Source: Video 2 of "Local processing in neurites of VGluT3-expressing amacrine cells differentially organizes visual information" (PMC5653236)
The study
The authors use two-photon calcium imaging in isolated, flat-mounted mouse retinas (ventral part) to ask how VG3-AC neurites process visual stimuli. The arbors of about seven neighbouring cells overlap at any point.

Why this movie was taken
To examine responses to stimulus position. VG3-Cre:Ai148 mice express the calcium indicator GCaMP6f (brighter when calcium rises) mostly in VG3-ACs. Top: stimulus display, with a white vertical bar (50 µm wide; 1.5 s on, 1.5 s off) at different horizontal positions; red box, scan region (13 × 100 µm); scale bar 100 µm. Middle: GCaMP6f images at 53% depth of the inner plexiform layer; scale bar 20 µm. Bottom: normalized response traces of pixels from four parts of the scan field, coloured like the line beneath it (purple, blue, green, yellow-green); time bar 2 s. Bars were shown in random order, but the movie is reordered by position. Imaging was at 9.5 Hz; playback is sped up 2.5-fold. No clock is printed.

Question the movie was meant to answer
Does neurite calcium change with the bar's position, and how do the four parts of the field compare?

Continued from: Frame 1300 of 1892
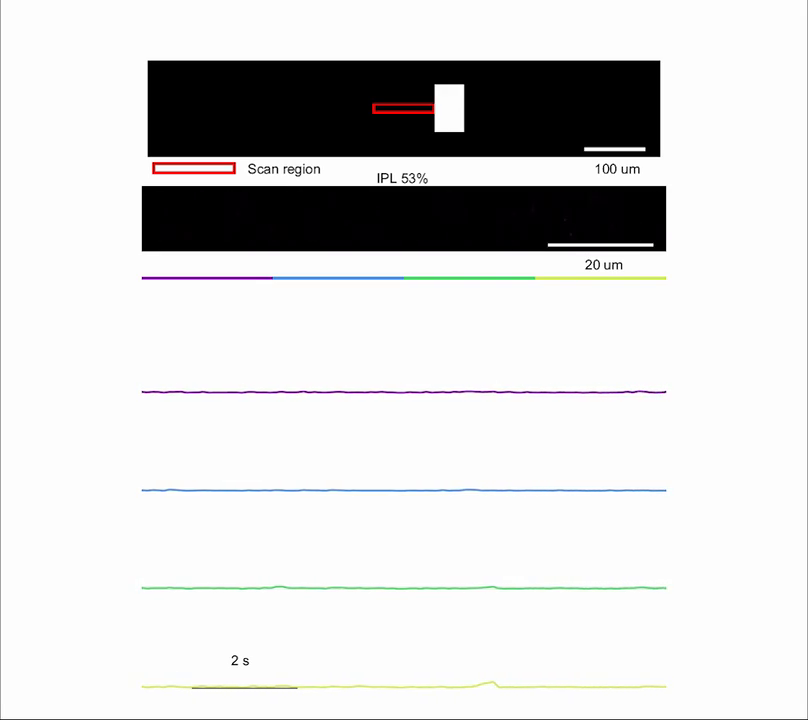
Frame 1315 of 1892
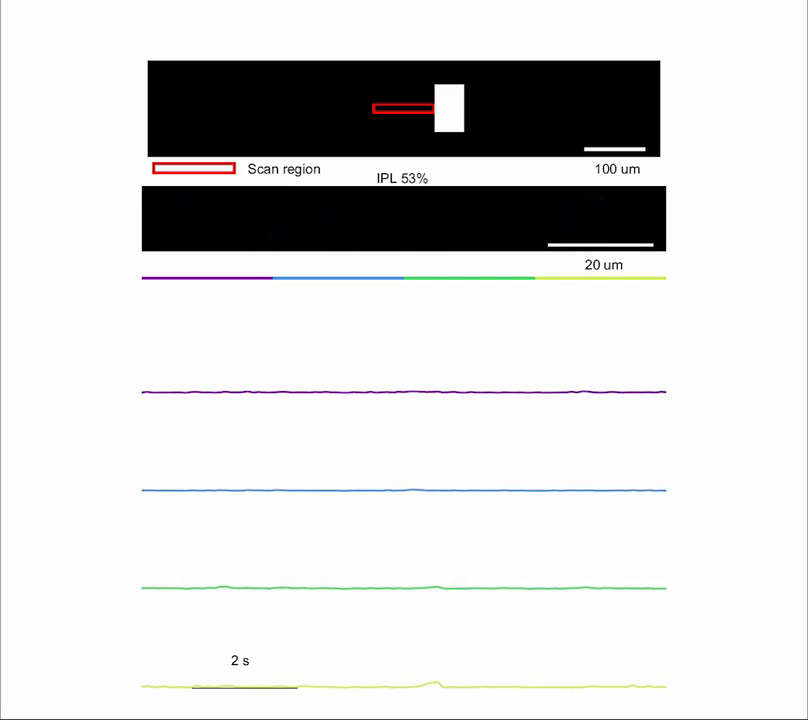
The VG3-AC neurites remain almost silent as the bar against the yellow-green end stays lit for about another 1.3 s (by the time bar), long enough to judge this onset. Earlier ON transients rose and largely faded within about a second, so the bar has failed again to evoke a stretch-wide response. Its ON excitation is probably too weak or too distant here, or cancelled by surround inhibition.

One possible exception is a faint varicosity-sized point in yellow-green. It appears at about the same place in more than one sample and then fades, around the time of a tiny lift in that stretch's trace, roughly half a second into the interval. It could be a residual local response at the edge of the responsive zone. However, a point at about the same place had also lit just before this bar appeared, so spontaneous calcium in one varicosity is the better guess, and the lift is no larger than ripples elsewhere. Purple, blue and green show no comparable rise. With the bar still on, this cycle's OFF response is untested.

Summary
VG3-ACs are axonless interneurons that, from other work, receive ON and OFF bipolar input and release transmitter from the same neurites. GCaMP6f reports calcium in their overlapping arbors. Times are from the time bar.

For the first 9 s or so, no bar was drawn and calcium stayed near baseline, apart from brief events in single varicosities and small purple bumps. Distant bars evoked nothing clear. At about 46–53 s, a bar drawn about 25 µm beyond purple evoked ON transients in purple, weaker ones in blue and none farther along. Purple calcium had largely decayed within a second, with the bar still lit. At about 55–63 s, with the bar touching the purple end, purple gave its largest responses. Blue and green then led (about 64–72 s), followed by green and yellow-green (about 73–81 s) and chiefly yellow-green (about 82–90 s), with smaller rises after many bar offsets. At about 91–99 s yellow-green still responded, variably, with little in green. From about 100 s the strip was almost silent, and bars drawn still farther away evoked no clear response up to the end.

Bipolar excitation, probably limited by inhibition, therefore seems to act locally within the plexus instead of spreading evenly through each arbor. This fits a separate estimate that signals spread only about 16 µm along VG3-AC neurites [PMC10997783].

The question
Yes: neurite calcium changes with bar position, and the preferred position shifts in order along the strip, from purple through blue and green to yellow-green. Frames 529–721 show purple active while green and yellow-green are nearly silent. Frames 845–910 show the reverse, frames 1053–1141 a response mainly in yellow-green, and frames 1161–1315 near silence.

The movie answers clearly that the four parts differ in preference. It answers only partly how far signals spread. Traces are normalized, each stretch pools several cells, and responses sit roughly 40–45 µm ahead of the drawn bar's centre, probably through misalignment. It also cannot separate narrow bipolar input from voltage loss along neurites or inhibition.

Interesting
1. ON calcium collapses while the bar stays lit, typically within 0.4–0.7 s of its peak (frames 529–1141). VG3-ACs receive transient bipolar input [PMC4467229], so release may wane, or amacrine inhibition may cut it short. I am confident of the transience, not the cause. Imaging glutamate on VG3-AC neurites, then blocking GABA and glycine receptors, would separate these.

2. OFF responses do not scale with ON responses. They were at most about a tenth of the ON peak in purple when it led (frames 633–721), but a fifth to a half in yellow-green soon after (frames 845–897), and once nearly equal there when ON was weak (frames 1053–1087). Later repeats at that position restored the ON response without enlarging the OFF one. Because VG3-AC somata have narrower OFF than ON centres and broader ON inhibition [PMC4467229], uneven inhibition is likelier than wider OFF drive. Confidence is low to moderate, with few trials. Mapping each with bright and dark bars at many positions, with ON bipolar drive blocked by L-AP4, would test this.

3. Neighbouring stretches can vary in opposite directions: across two cycles at one bar position (frames 845–897), green's ON trace peak fell by about a third while yellow-green's rose slightly. Local release or inhibition may fluctuate independently. Confidence is low, because at other positions neighbours rose or fell together. Many repeats, with sparsely labelled single cells, would show whether such variability exists within one arbor.

